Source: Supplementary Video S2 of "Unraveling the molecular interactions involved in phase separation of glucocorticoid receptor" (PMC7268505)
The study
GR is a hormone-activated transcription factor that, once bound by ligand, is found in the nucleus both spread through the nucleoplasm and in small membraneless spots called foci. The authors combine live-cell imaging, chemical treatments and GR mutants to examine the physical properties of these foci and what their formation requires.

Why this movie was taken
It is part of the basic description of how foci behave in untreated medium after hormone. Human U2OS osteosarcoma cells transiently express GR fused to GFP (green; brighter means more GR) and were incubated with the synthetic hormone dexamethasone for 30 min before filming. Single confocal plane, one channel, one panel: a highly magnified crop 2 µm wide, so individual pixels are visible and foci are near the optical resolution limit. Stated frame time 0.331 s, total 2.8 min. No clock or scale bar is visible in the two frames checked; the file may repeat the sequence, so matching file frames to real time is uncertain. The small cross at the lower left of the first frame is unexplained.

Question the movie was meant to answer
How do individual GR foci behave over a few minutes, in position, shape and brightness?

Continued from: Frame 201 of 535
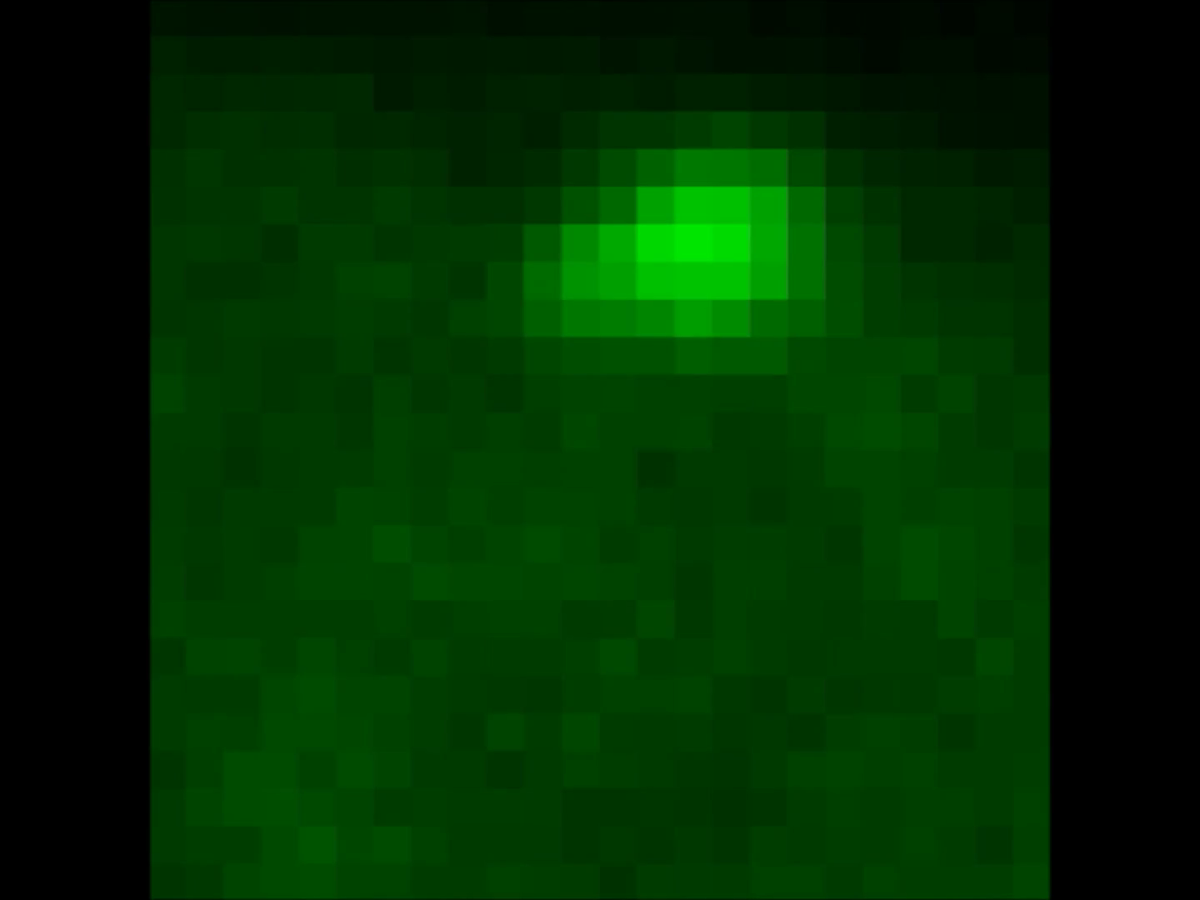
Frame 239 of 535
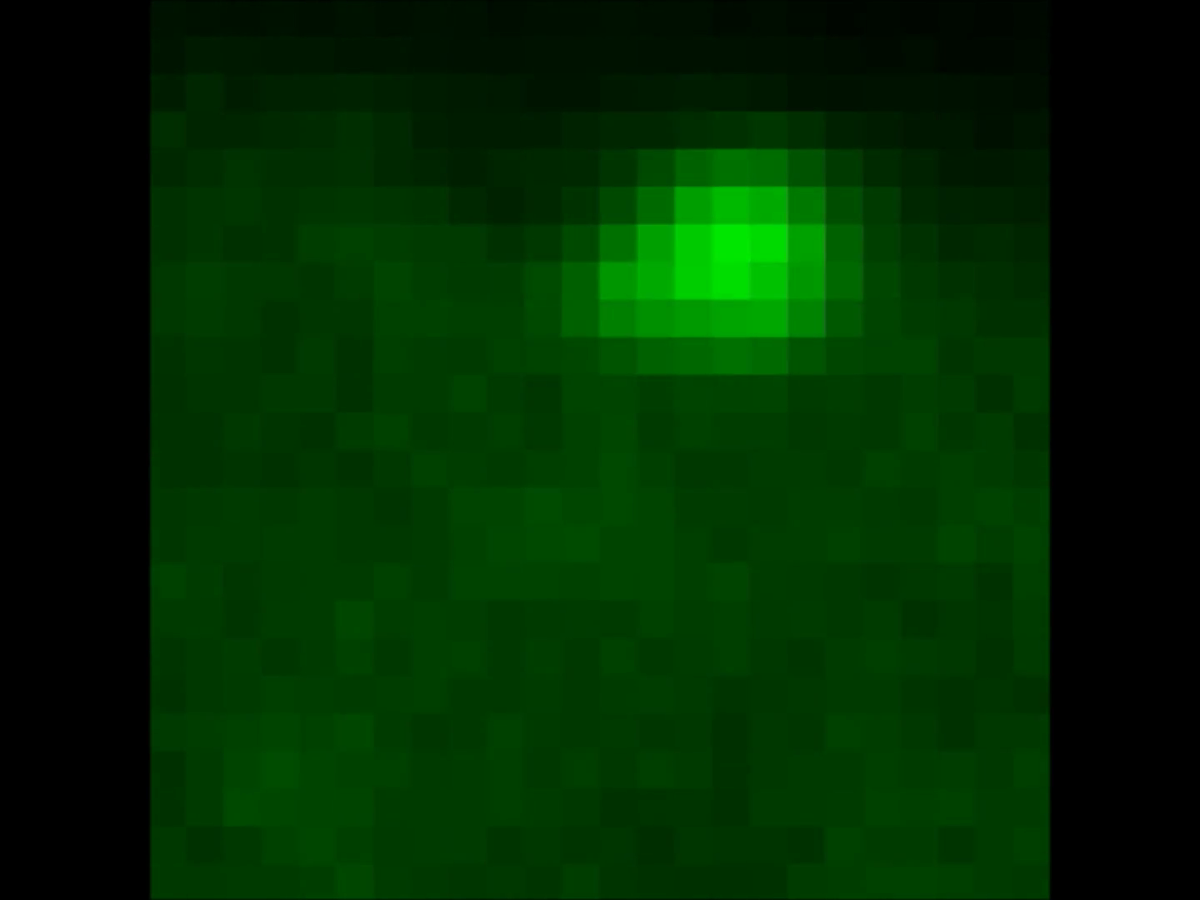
The joined GR foci stay together as one body that continues to round up, though slowly and incompletely. Early on the shoulder retracts by roughly 0.08 µm toward the core while the peak barely moves. Later the peak shifts about 0.05–0.1 µm away from the side the weak focus came from, and the remaining shoulder follows only partly, so little further rounding occurs. A blunt taper persists, pointing away from the receptor-poor edge.

Persistence without separation makes a brief crossing less likely and favours coalescence. The slow finish could mean that the merged body is viscous, or that chromatin holds the two parts at separate points; overlap at different depths is still not excluded.

The core brightens modestly as the shoulder shortens, consistent with receptor being drawn inward, but it dims again by the end, so flicker or focus may explain much of this. The late shift of the whole body probably reflects local chromatin or nuclear motion.

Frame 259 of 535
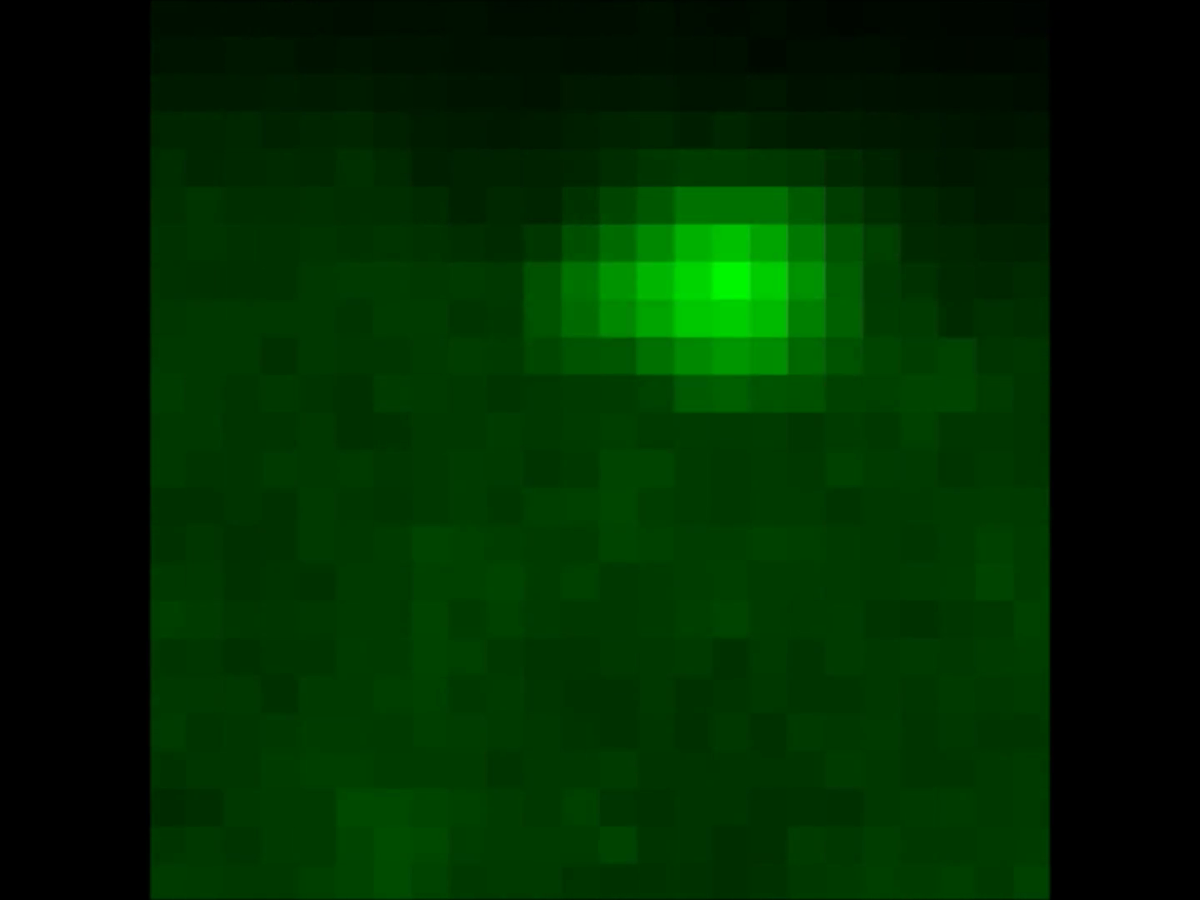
The merged GR body stays whole but stops rounding up. Its core shifts gradually by about 0.06–0.08 µm away from the receptor-poor edge, mostly in the second half. That edge appears to move the same way, so nuclear drift or coherent chromatin motion probably carries much of the shift.

The shoulder left from the weak focus follows less. The taper, which had slanted away from the edge, now points straight out to the side, and its dim tip reaches about a pixel farther from the core. The body has therefore turned or sheared slightly rather than becoming more compact. A freely relaxing, low-viscosity droplet should not keep such a shoulder, so this favours slow internal flow or two parts held by separate chromatin segments; a second focus overlapping at another depth also fits.

The peak flickers without lasting gain or loss, so receptor content looks stable. Far from the body, a faint receptor enrichment appears to wander by some 0.3 µm, but it is barely above background.

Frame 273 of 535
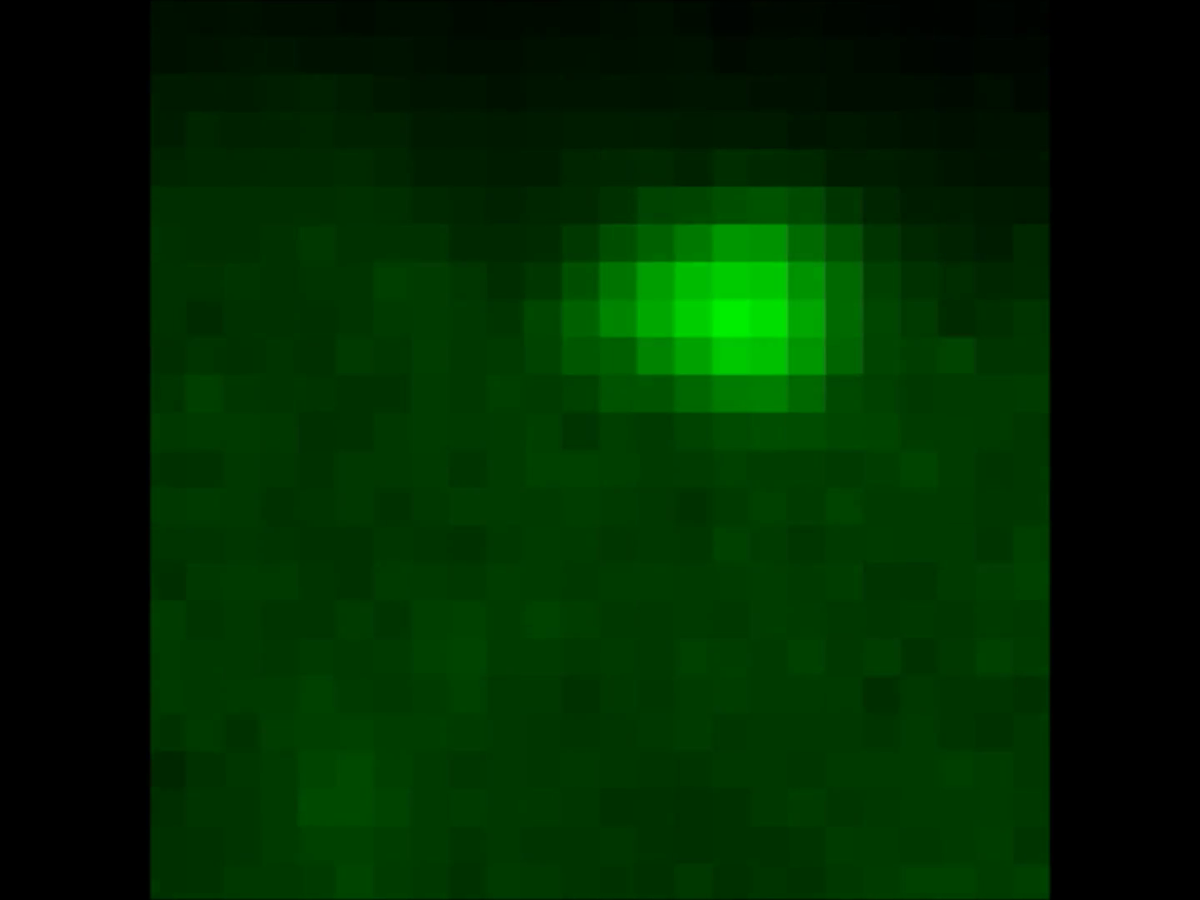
The merged GR body stays whole and becomes slightly more compact again, so its rounding had paused rather than stopped for good. Its core moves gradually away from the receptor-poor edge by about 0.06 µm and edges slightly away from the shoulder. The shoulder's tip dims and draws in by perhaps half a pixel, leaving a shorter, blunt taper. Slow coalescence of a viscous or chromatin-held body would look like this. A second focus sinking out of focus is less likely, because the body's total signal relative to the pool stays level. The peak stays about as bright, so no net receptor gain or loss is evident.

The distant faint enrichment persists through the interval and drifts by up to about 0.1 µm, partly toward the edge. Its persistence makes a dim, real GR focus more likely than noise. The edge beside the merged body retreats in the same direction as the body by about half as much, so part of the body's shift is shared drift or coherent chromatin movement. The remainder, and the different path of the faint enrichment, point to local motion, though both are near the measurement limit.

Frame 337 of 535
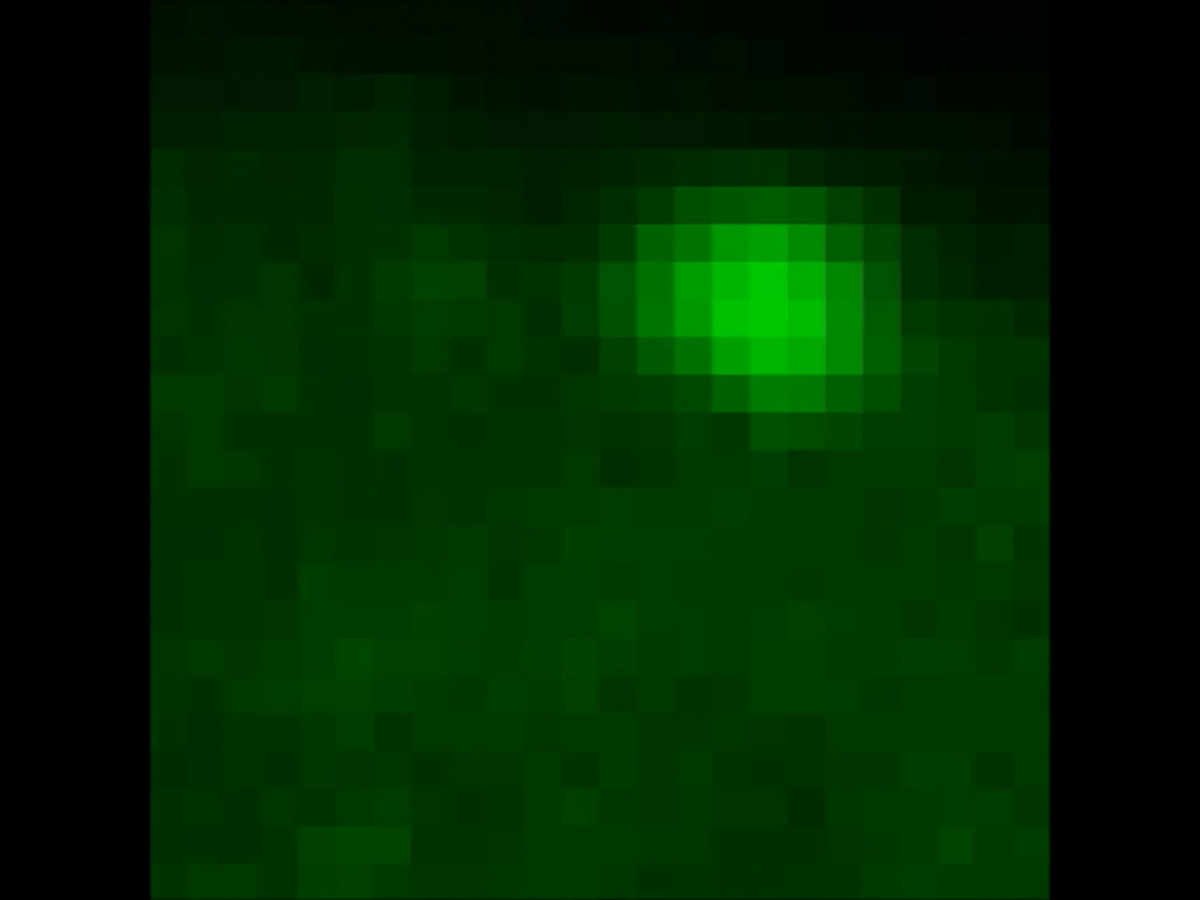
The merged GR body comes close to round, completing most of the relaxation that began when the weak focus joined it. It is now about 1.2 times as long as wide, much like the strong focus before the meeting, and the taper on that side is absorbed into a broad core about 0.4 µm long. The rounding is uneven: the long axis lengthens slightly and tilts before it shortens. No partner re-emerges from the body, which favours slow coalescence, although a partner stacked at another depth would look similar. This weakens my suggestion that separate chromatin anchors were keeping the shoulder out.

The peak dims by about a sixth while the bright plateau widens, yet the dispersed pool hardly fades and the body's total signal stays level with it. Receptor is therefore probably evening out within the body rather than being lost to bleaching or to the pool, though a small focal change could contribute. The body still jiggles: it first slips slightly toward the receptor-poor edge and back, then shifts about 0.07 µm away from the former shoulder, mostly at the end.

The distant faint enrichment disappears. At the end a different dim patch stands about 0.7 µm from the body, near where the weak focus first lay. The body has not lost a matching amount of signal, so this is not the old partner escaping.

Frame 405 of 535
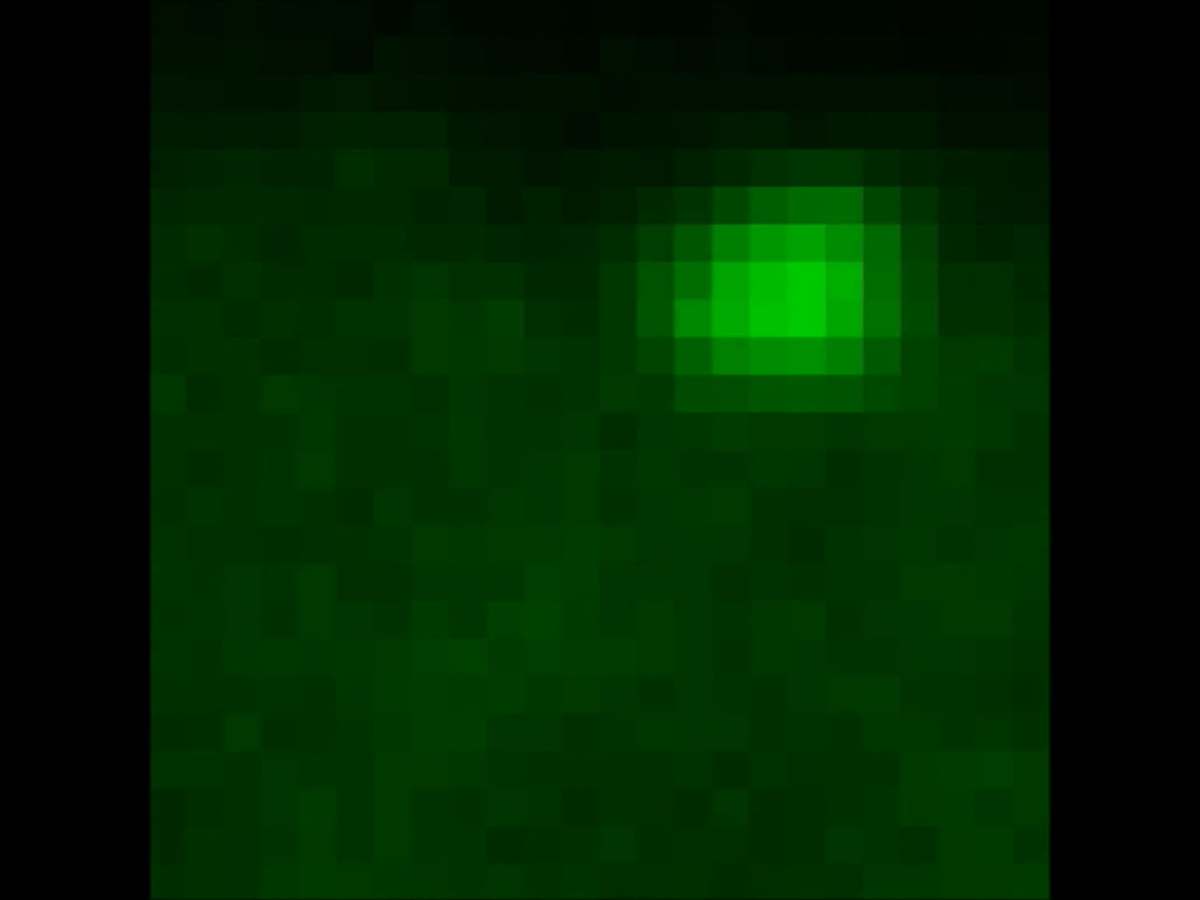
The fused GR body reaches its roundest form early in this interval, about 1.15 times as long as wide, but does not hold it. The small bulge facing away from the receptor-poor edge is drawn in, and the body then lies slightly elongated along the edge, at about 1.2–1.3 times. The strong focus alone also fluctuated over this range, so a soft body being gently deformed fits, as do two incompletely mixed parts. No second peak splits off, so a brief crossing becomes still less likely, though a partner stacked along the optical axis would be hidden.

The body is about 0.4 by 0.33 µm, somewhat longer than the original strong focus. The peak stays steady while the dispersed pool keeps fading by roughly a tenth, probably through bleaching; the body's total signal falls with the pool, so the steady peak reflects a slightly tighter core and gives no evidence of receptor gain.

The body still jiggles, swinging back and then forward sideways to end about 0.06 µm farther from the former shoulder. A dim patch about 0.75 µm away, near the site the weak focus once held, persists and shifts a little the same way. It is probably a small or mostly out-of-plane GR enrichment carried by the same local motion.

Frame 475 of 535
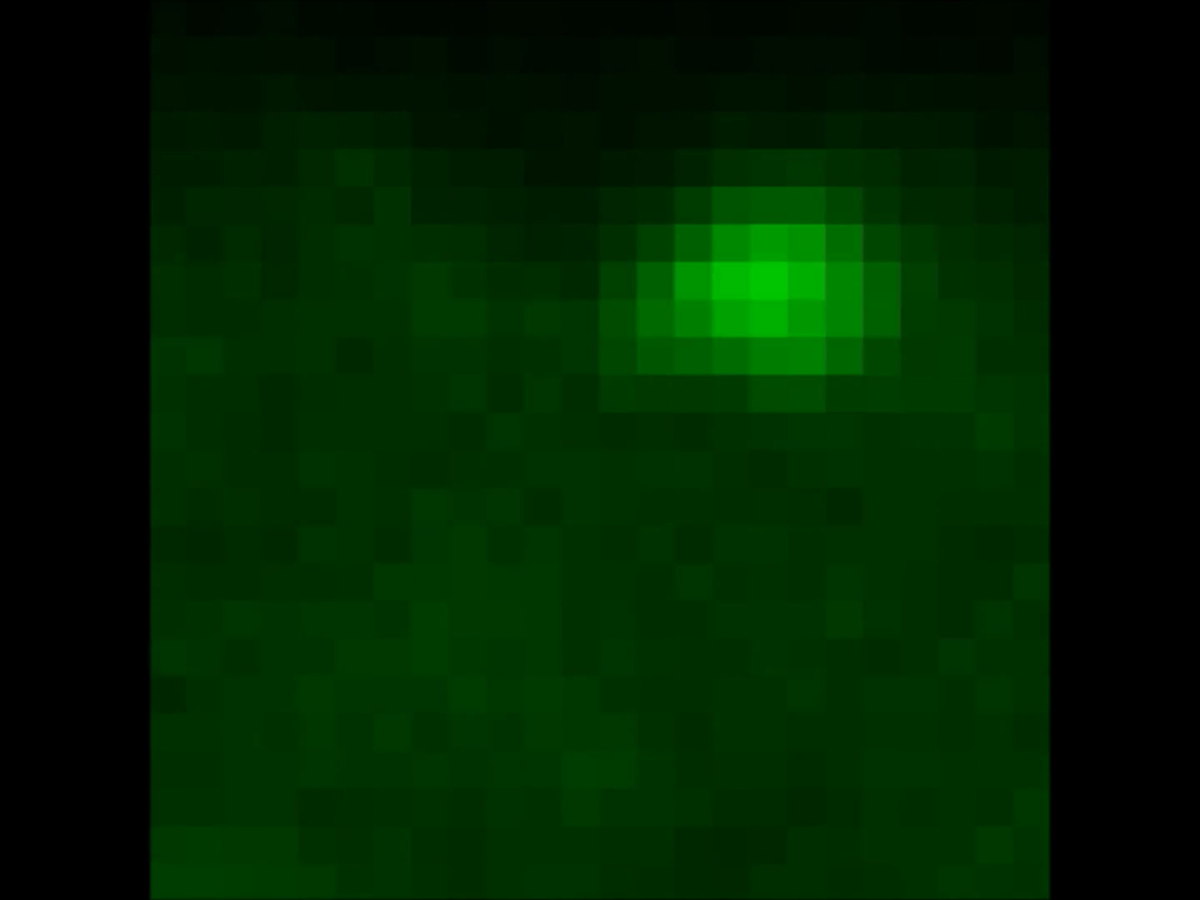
The fused GR body remains a single assembly and keeps jiggling within a small space, as expected if crowded nucleoplasm or attached chromatin confines it. It moves about 0.06 µm toward the receptor-poor edge in the first third, slips nearly all the way back, and drifts about 0.05 µm sideways toward the side the weak focus came from. The edge follows the first swing only slightly, so local motion probably contributes. The dim patch about 0.75 µm away slides sideways the same way as the body, which suggests that they share a moving stretch of chromatin or nucleoplasm.

The body ends about 1.3 times as long as wide, lying along the edge with a dim taper on the former shoulder's side. A soft body deforming as chromatin moves could do this, as could two parts that have not fully mixed. No second peak or dim gap appears, so the foci show no sign of parting.

The peak flickers. Late in the interval the body's total signal slips by up to a tenth relative to the dispersed pool, which could be a small focal change or a modest net loss of receptor. The dim patch stays too weak to count as a clear focus.

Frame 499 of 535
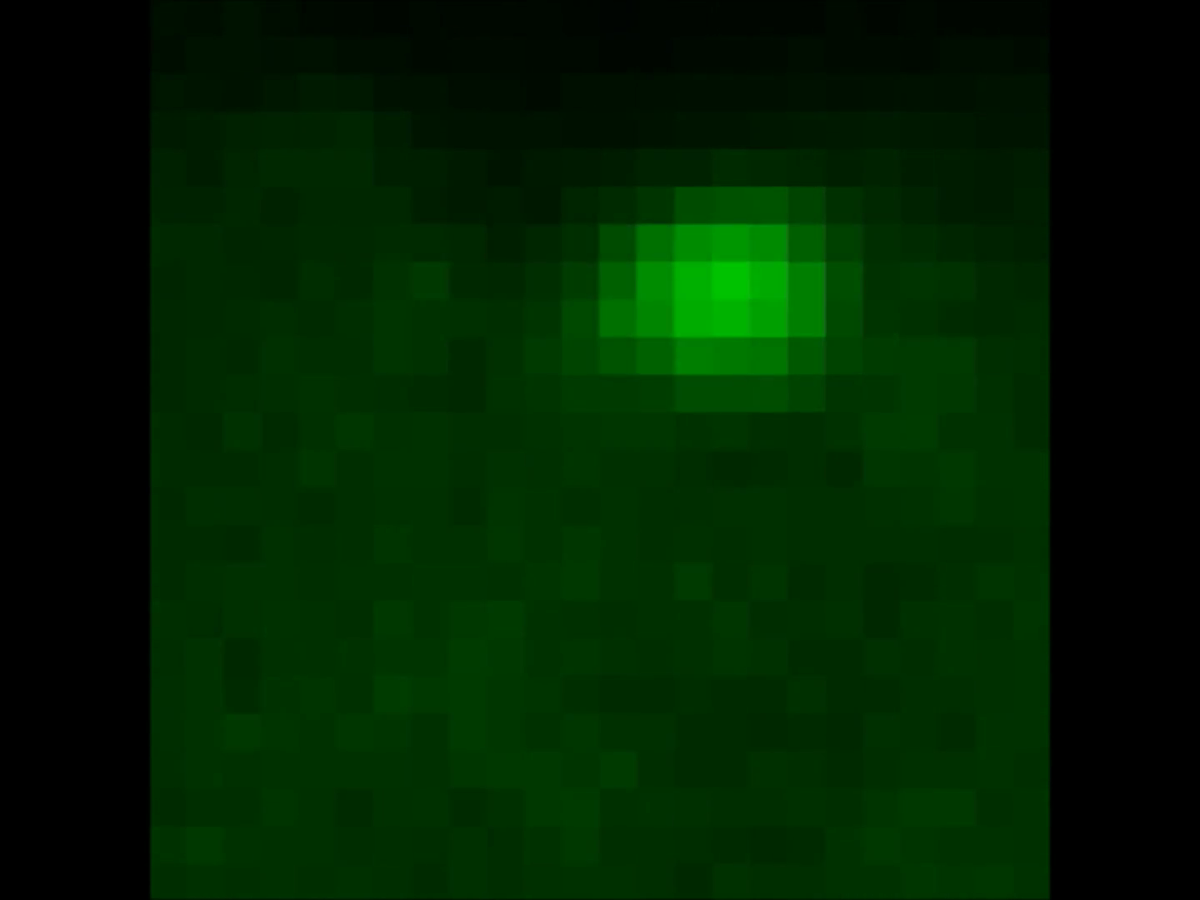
The fused GR body keeps jiggling as one assembly. It first nudges toward the receptor-poor edge by perhaps 0.03 µm and comes back, then slides sideways by about 0.1 µm toward the side the weak focus came from, mostly in the second half. This continues the sideways drift in my last note. The receptor-poor notch beside the body deepens slightly rather than keeping pace, and the dim neighbouring patch moves much less, so only part of the slide can be shared drift; local motion of chromatin or nucleoplasm probably supplies the rest.

The body stays elongated along the edge, about 1.3 times as long as wide throughout, with a dim shoulder on the side it moves toward. The shoulder does not grow into a lobe or a second peak, so the original partners are not pulling apart. A soft fused body held slightly stretched fits, as do two parts that have joined without fully mixing. Peak signal flickers without lasting change, and the body's total signal holds roughly level with the fading pool, so receptor entry and exit, if ongoing, appear near balance.

